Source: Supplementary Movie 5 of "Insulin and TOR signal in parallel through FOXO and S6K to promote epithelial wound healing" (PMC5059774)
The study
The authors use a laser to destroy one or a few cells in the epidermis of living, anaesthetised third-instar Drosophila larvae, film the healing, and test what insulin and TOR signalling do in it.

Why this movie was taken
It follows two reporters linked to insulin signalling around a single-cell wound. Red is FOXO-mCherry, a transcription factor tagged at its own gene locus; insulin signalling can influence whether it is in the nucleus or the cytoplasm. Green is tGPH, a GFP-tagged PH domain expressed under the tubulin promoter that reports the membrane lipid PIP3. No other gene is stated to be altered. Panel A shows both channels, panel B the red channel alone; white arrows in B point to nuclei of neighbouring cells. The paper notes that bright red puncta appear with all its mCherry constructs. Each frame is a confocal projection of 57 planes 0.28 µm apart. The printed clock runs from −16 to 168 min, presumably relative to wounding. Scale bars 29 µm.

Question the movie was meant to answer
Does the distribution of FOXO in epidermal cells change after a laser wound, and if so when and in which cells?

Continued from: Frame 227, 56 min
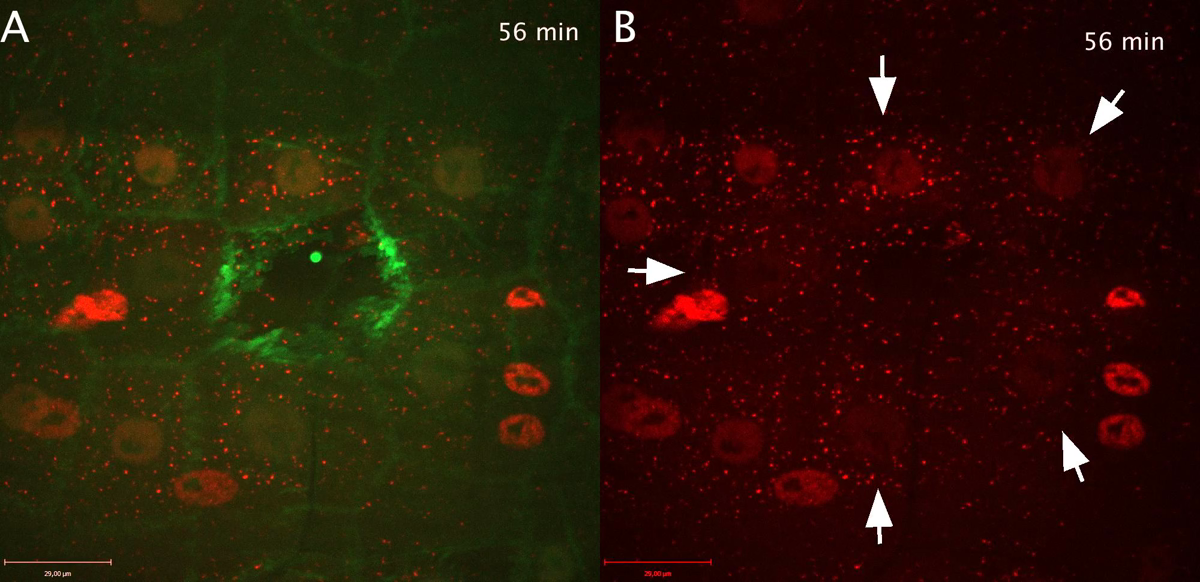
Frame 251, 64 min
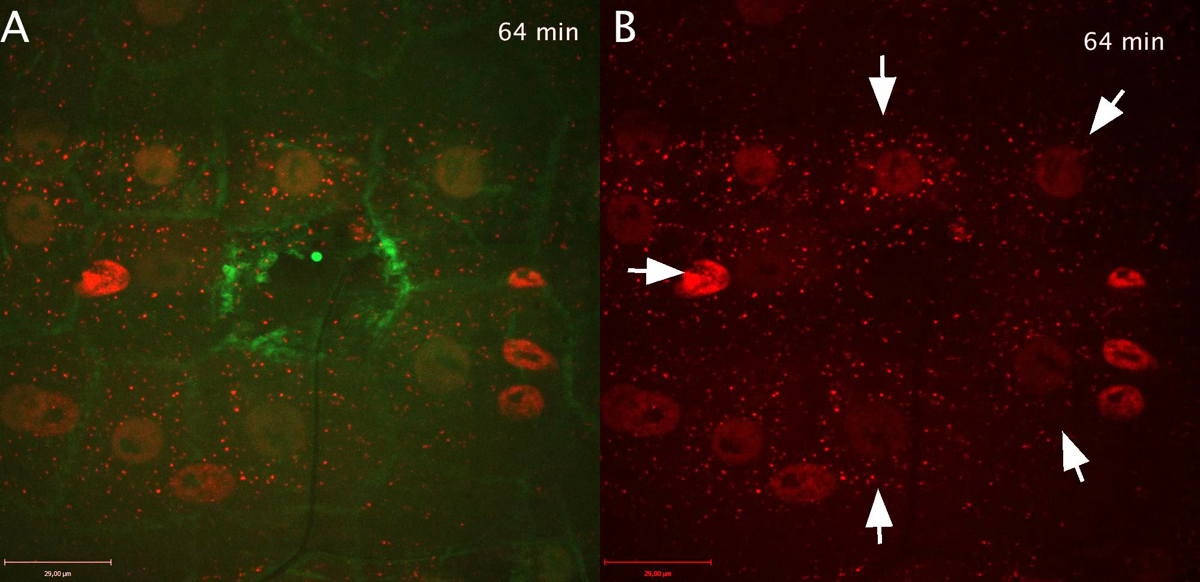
The bordering cells are advancing their wound-facing membrane, and FOXO's return is spreading from the upper neighbour to the others. The left neighbour's tGPH-rich edge has split, with a second cluster of lobes now further into the gap at the upper left. This fits a PIP3-rich protrusion spreading inward. The right edge has thinned, especially along the lower-right neighbour, so the activity remains uneven around the wound.

The upper neighbour's nucleus gains a little more FOXO, and the upper-right nucleus now rises clearly. Both lower nuclei show only faint gains, with dark hollows reappearing. The upper-left diagonal nucleus stays level and the deep nuclei have not brightened, so re-import is the better reading for the upper two cells. It is still tentative for the lower pair, where a shift of focus toward the epidermis could account for part of the change. The left neighbour's nucleus, beside the edge that keeps much of its tGPH, stays very faint. The bright body at its arrow has moved in the same direction, and about as far, as the right-hand deep nuclei, strengthening the case that it lies in their layer.

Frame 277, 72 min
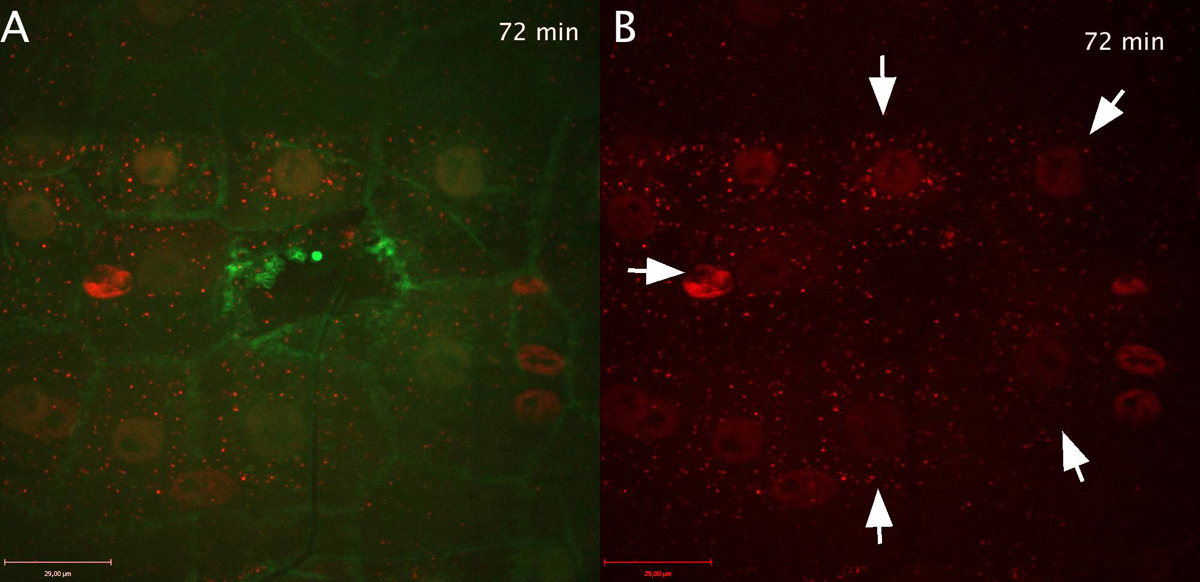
The bordering cells are still extending tGPH-rich membrane into the gap, and the wound edge is becoming more continuous. The left neighbour's inner cluster of lobes now forms a fuller mesh at the upper left. A thin oblique tGPH line runs along the lower edge toward the right side, across the lower-right stretch that had lacked enrichment. This could be the lower cells advancing a thin margin; the dark opening is now a narrow band between this line and the left neighbour's mesh. tGPH has nearly gone from the lower part of the right edge, so any PIP3 enrichment remains uneven.

Borders across the sheet have sharpened while the deep nuclei dimmed, suggesting focus nearer the epidermis; the lower line may have been there but out of focus earlier.

FOXO gives no sign of further re-import, but no clear sign of renewed export either. mCherry falls across the whole sheet at this time point, in diagonal and distant nuclei and in the cytoplasm as well as in the bordering nuclei, while nuclear tGPH falls much less. A common loss of mCherry signal therefore explains most of the dip, and the upper and upper-right nuclei still stand out well above their level during the first half hour.

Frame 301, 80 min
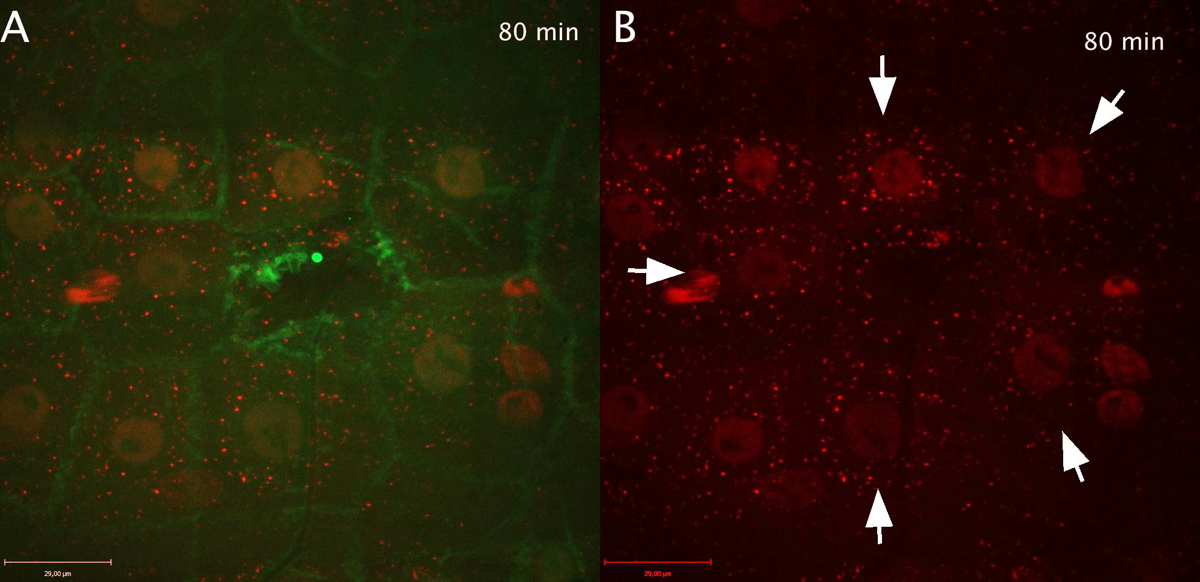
The bordering cells continue to bring FOXO back into their nuclei, now including the lower-right and left neighbours, while they extend tGPH-rich membrane into the gap. All five arrowed nuclei stand out more clearly in mCherry, most obviously the lower-right one. The left neighbour's own nucleus, barely detectable for most of the response, shows again as a disc with a dark hollow, away from the smeared deep nucleus. Diagonal nuclei have brightened too, so better signal from the epidermis contributes, but the lower-right nucleus gains more than they do. The lower nucleus remains weakest.

On the left side, tGPH has faded along the original border, while the inner lobes have joined into a continuous mesh reaching the stationary bright body. The lower cells' margin is thicker and extends further right. PIP3-rich membrane is therefore probably moving with an advancing front, and the clearly dark opening is about a third of its area at 8 min. The upper neighbour recovered FOXO first, after its edge lost tGPH, but the left neighbour now starts to recover while its front is still bright. Nuclear output and membrane tGPH may be uncoupling in that cell, perhaps because PIP3 signalling is becoming confined to the front.

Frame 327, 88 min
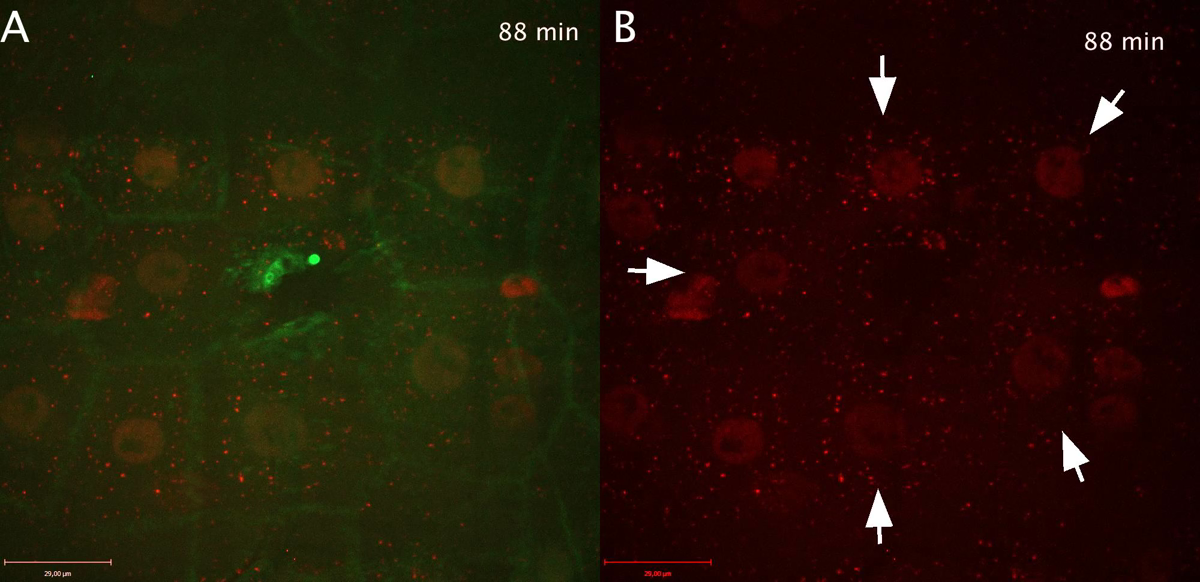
The bordering cells' PI3K-type response is becoming patchier, while FOXO continues a partial return to some of their nuclei. tGPH has largely faded from the folded right edge and the original left border. It persists mainly in the left neighbour's inner mesh, now a compact cluster around a small ring, and in the lower cells' margin, which has changed from branched folds to a smoother oblique streak. A faint line across the upper-right part of the gap may be a thin margin advancing from that side, but a fine branched strand has lain along nearly the same path since the wound emptied, so it need not be new membrane. PIP3 or membrane folding is probably declining away from these fronts, but distant borders and puncta have dimmed too, so a focus change exaggerates the loss. What remains open is a dark band between the left mesh and the lower margin; most of the original wound area now carries some membrane or cytoplasm.

Despite that dimming, the left and upper-right neighbours' nuclei keep or gain FOXO contrast while diagonal nuclei lose some, which favours re-import there. The upper and both lower nuclei dim with the rest of the sheet, so recovery remains uneven.

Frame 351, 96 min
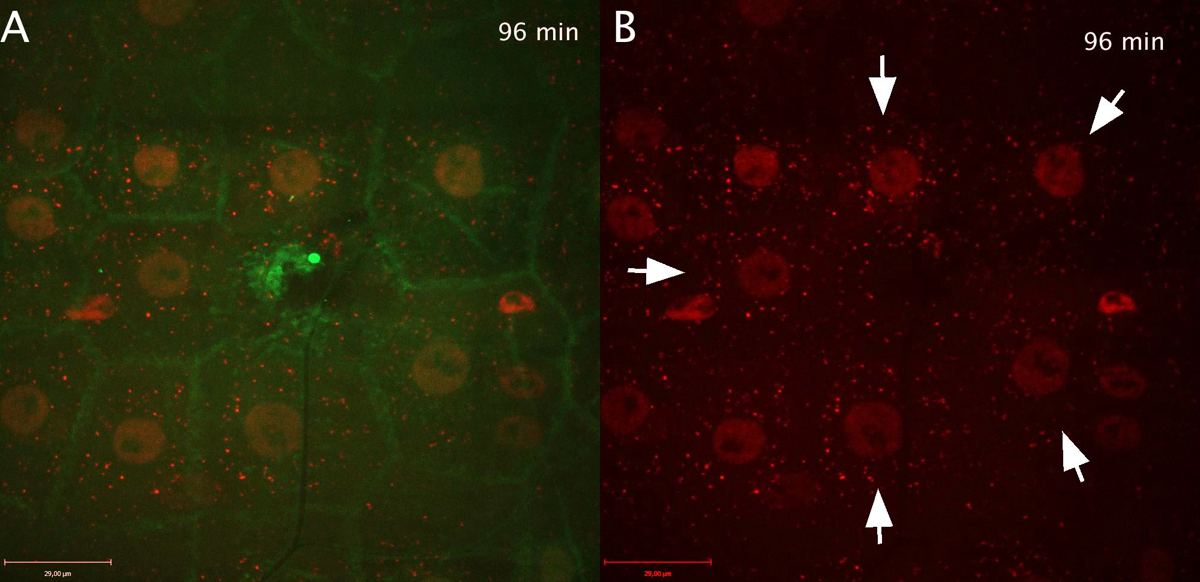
The bordering cells are close to covering the wound, while FOXO's return to their nuclei becomes clear in all five. The left neighbour's tGPH-rich mesh has spread into a broad crescent that reaches the stationary body, and the lower margin has changed from an oblique streak into branched folds lying closer beneath it. The darkest open area between them has shrunk. A thin tGPH line now runs from the lower-left corner into the former wound, perhaps a new contact between the left and lower neighbours. The right edge resembles an ordinary border in nearly its original place, so this side has moved least, and strong tGPH, and probably PIP3, is largely confined to the left and lower fronts.

All five arrowed nuclei stand out more in mCherry, most strikingly the lower neighbour's, where a clear hollow has reappeared. Diagonal nuclei and distant borders have also sharpened, so better epidermal focus explains part of this, but the lower nucleus gains proportionally more than they do. The thin dark line across the lower cell follows no tGPH border. It has been present since before wounding, branches inside the wound and shifts relative to the epidermal cells, so it is probably a fine tracheal or nerve branch in another layer, though a cuticle crease is possible.

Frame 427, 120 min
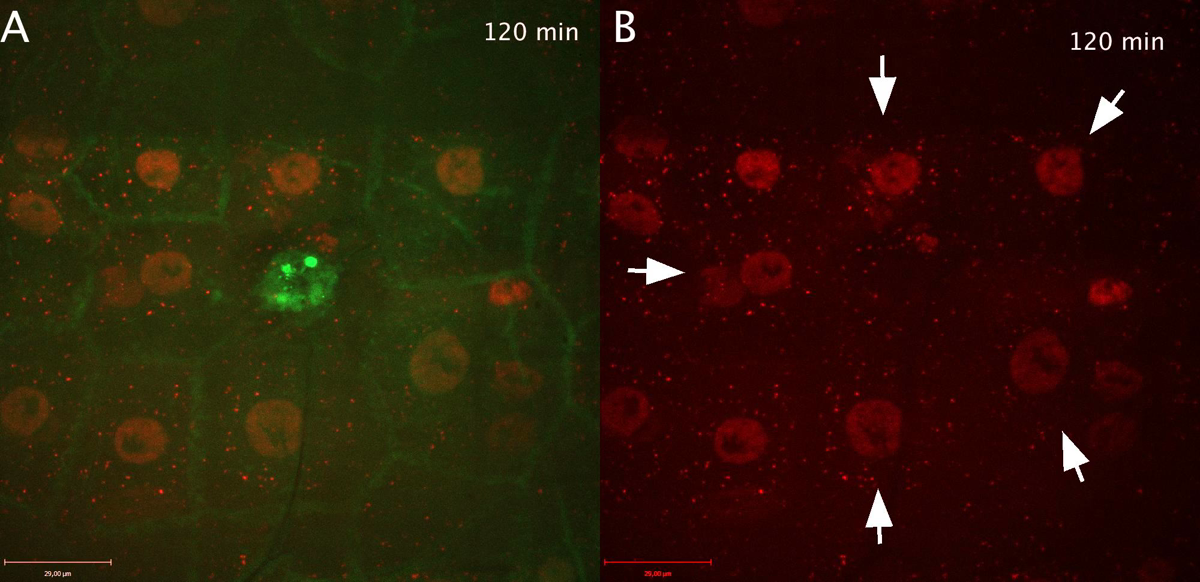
The bordering cells appear to bring their fronts together over the wound while FOXO continues to return to their nuclei. By 104 min the left neighbour's tGPH-rich crescent and the lower margin almost enclose the remaining dark gap. By 112 min only a small opening is left, and at 120 min one compact, mottled tGPH patch covers nearly all of it. The patch's outer left and lower limits have drawn inward, so PIP3-rich membrane is probably moving and gathering with the fronts. A projection cannot show whether the cells have sealed or merely overlap. New bright bodies beside the stationary one could be internalised membrane, tight folds or remnants of the dead cell. The mCherry cluster has moved inward from the upper-right wound edge, by roughly 15 µm since 8 min, so it may ride on or within an advancing cell.

FOXO is clearer in the left, upper and upper-right neighbours' nuclei, and the left one now resembles its lower diagonal neighbour. Diagonal nuclei have brightened too, so better focus contributes, and the two lower nuclei change less. tGPH remains intense at the closure site, so a bright local front no longer goes with nuclear FOXO loss. The body abutting the left nucleus is probably the deep one, shifted again.

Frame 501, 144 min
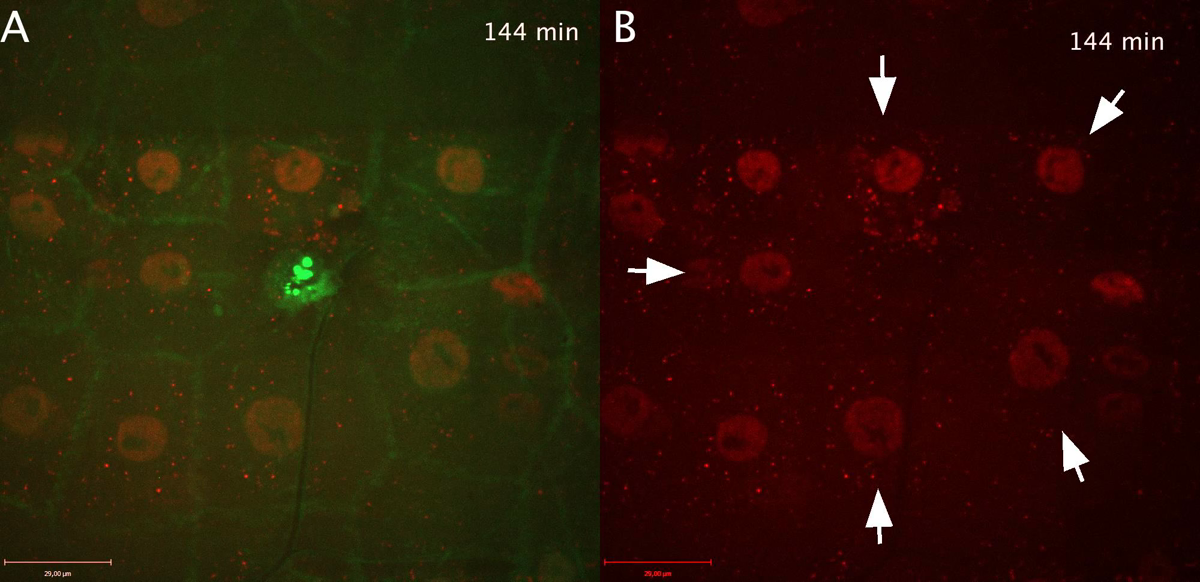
The bordering cells now seem to be consolidating the closed site rather than moving fronts across it. The tGPH patch shrinks a little and its mesh thins, especially on the upper left, so PIP3-rich or folded membrane is probably being dismantled. By 136 min several intensely tGPH-positive round bodies stand where one dominated at 128 min, and by 144 min they form a tight cluster with smaller ones below. Membrane being internalised and fusing could explain this, as could compacted folds or engulfed remnants; in another movie of this study, neighbouring cells take up dead-cell material and form vacuoles. Junctional sealing still cannot be judged.

FOXO remains nuclear in all five neighbours with little further gain, so re-import has largely levelled off. The deep nucleus has faded beside the left neighbour's own, which stays a clear disc with its hollow, confirming that its recovery was not overlap.

The mCherry cluster that had travelled inward with the closing wound is now scattered between the upper nucleus and the wound; it fades at 136 min and returns, which suggests changing depth rather than FOXO export. Wound debris inside the upper cell would fit, but blood-cell contents cannot be excluded. The fine dark strand beside the patch was there before wounding and merely lies closer to it now.

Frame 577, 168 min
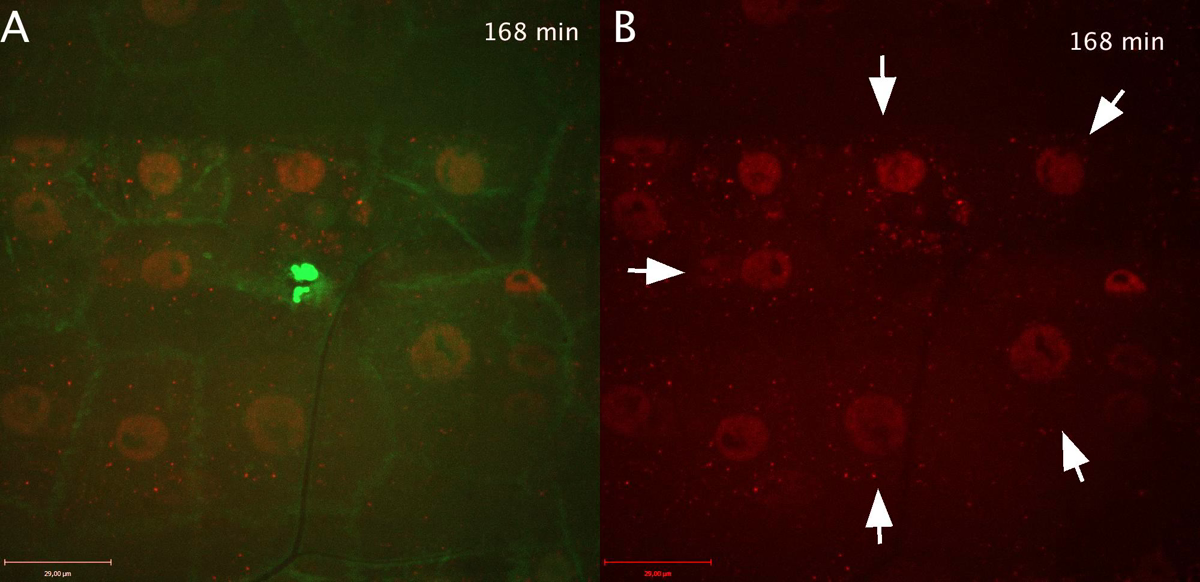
The bordering cells appear to be ending their PI3K-type response, while remnants of it stay packed at the closed site. The tGPH mesh thins to faint haze by 168 min, and the round bodies have merged or compacted into two intensely positive, lobed masses. That fits fusion of internalised membrane, although crowded folds or dead-cell remnants remain possible, so their brightness need not mean ongoing PIP3 signalling. The border between the two right-hand neighbours now extends inward beyond the wound's old corner, toward the site, so these cells have probably made new contact there. A tapering tGPH strand on the other side runs through the middle of the left neighbour toward its nucleus, so it is more likely that cell's own membrane or a retracting protrusion than a new border. Neither shows that junctions have sealed.

FOXO stays nuclear in all five neighbours. The lower and upper-right nuclei dim at times, but the lower diagonal nucleus does too, so renewed export is unlikely. The left nucleus briefly looks elongated as the deep nucleus overlaps it again.

Overall, FOXO left bordering nuclei within 8 minutes and returned cell by cell, first in the upper neighbour, as the gap was covered. This timing fits transient local insulin/PI3K signalling, but cannot establish its cause.

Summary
Larval epidermal cells keep FOXO nuclear when insulin/PI3K signalling is low; in other work, PIP3 recruits Akt, which phosphorylates FOXO and holds it in the cytoplasm. Before wounding (–16 and –8 min), FOXO was nuclear throughout the sheet and tGPH only faintly marked borders. This may partly reflect mounting, since FOXO-GFP enters nuclei within about five minutes of imaging in another movie of the study. At 0 min the central cell had been hit and its neighbours still had nuclear FOXO. By 8 min, the five bordering cells had gathered tGPH on their wound-facing membranes and lost most nuclear FOXO. tGPH there peaked at about 24 min.

From about 32 to 80 min these cells spread thin, folded membrane inward while the original borders barely moved, and the clearly open area fell to about a third. tGPH faded first from the upper edge and last from the left. From 80 to 120 min the fronts, mainly from the left and below, converged. FOXO returned first to the upper nucleus (40–56 min), then to the others. By 168 min the tGPH mesh was faint, with intensely positive bodies left at the site. Junctional sealing could not be judged.

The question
Yes: FOXO distribution changes after wounding. It is still nuclear at 0 min and falls to about a fifth or less of its nuclear contrast in all five bordering nuclei by 8 min. Return starts in the upper neighbour at about 40 min and is clear there by 56 min, in the upper-right by 64 min, in the lower-right and left from about 80 min, and in the lower by 96 min. It is largely level after 120 min, below the starting brightness. Diagonal cells keep more than half of their nuclear FOXO at 8 min, while some cells farther left dim strongly at 8 min and partly recover by 16 min.

The movie answers timing and location well for this wound at eight-minute resolution. It only partly shows export: cytoplasmic mCherry rises modestly, most clearly in the upper cell, and focus and bleaching affect intensity. It does not establish that insulin signalling causes the change.

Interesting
FOXO loss is prolonged in bordering cells but may be brief in cells beyond them: far-left nuclei dim at 8 min and partly regain FOXO by 16 min while their tGPH holds. A fast, far-reaching signal such as a calcium wave might start export, with a free edge sustaining it. Moderately sure; test with faster imaging, a constitutive nuclear marker and blocked gap junctions.

FOXO returns cell by cell. The upper neighbour loses edge tGPH first and regains FOXO first, but the left neighbour recovers while its front is still bright. Each cell may end its own PI3K response, or the front may be isolated from the nucleus. Fairly sure of the order, unsure of the cause; test with an Akt activity reporter, a membrane marker that does not bind PIP3, and timed PI3K inhibition.

A stationary tGPH ring in the gap fills and brightens abruptly between 40 and 48 min, and further bodies join it from 112 min and compact by 168 min. Cells may be internalising excess front membrane or engulfing remnants of the dead cell, as neighbours do in another movie of the study. Sure they persist, unsure what they are; test with endosomal and lysosomal markers, tGPH expressed only in neighbours, or blocked dynamin.

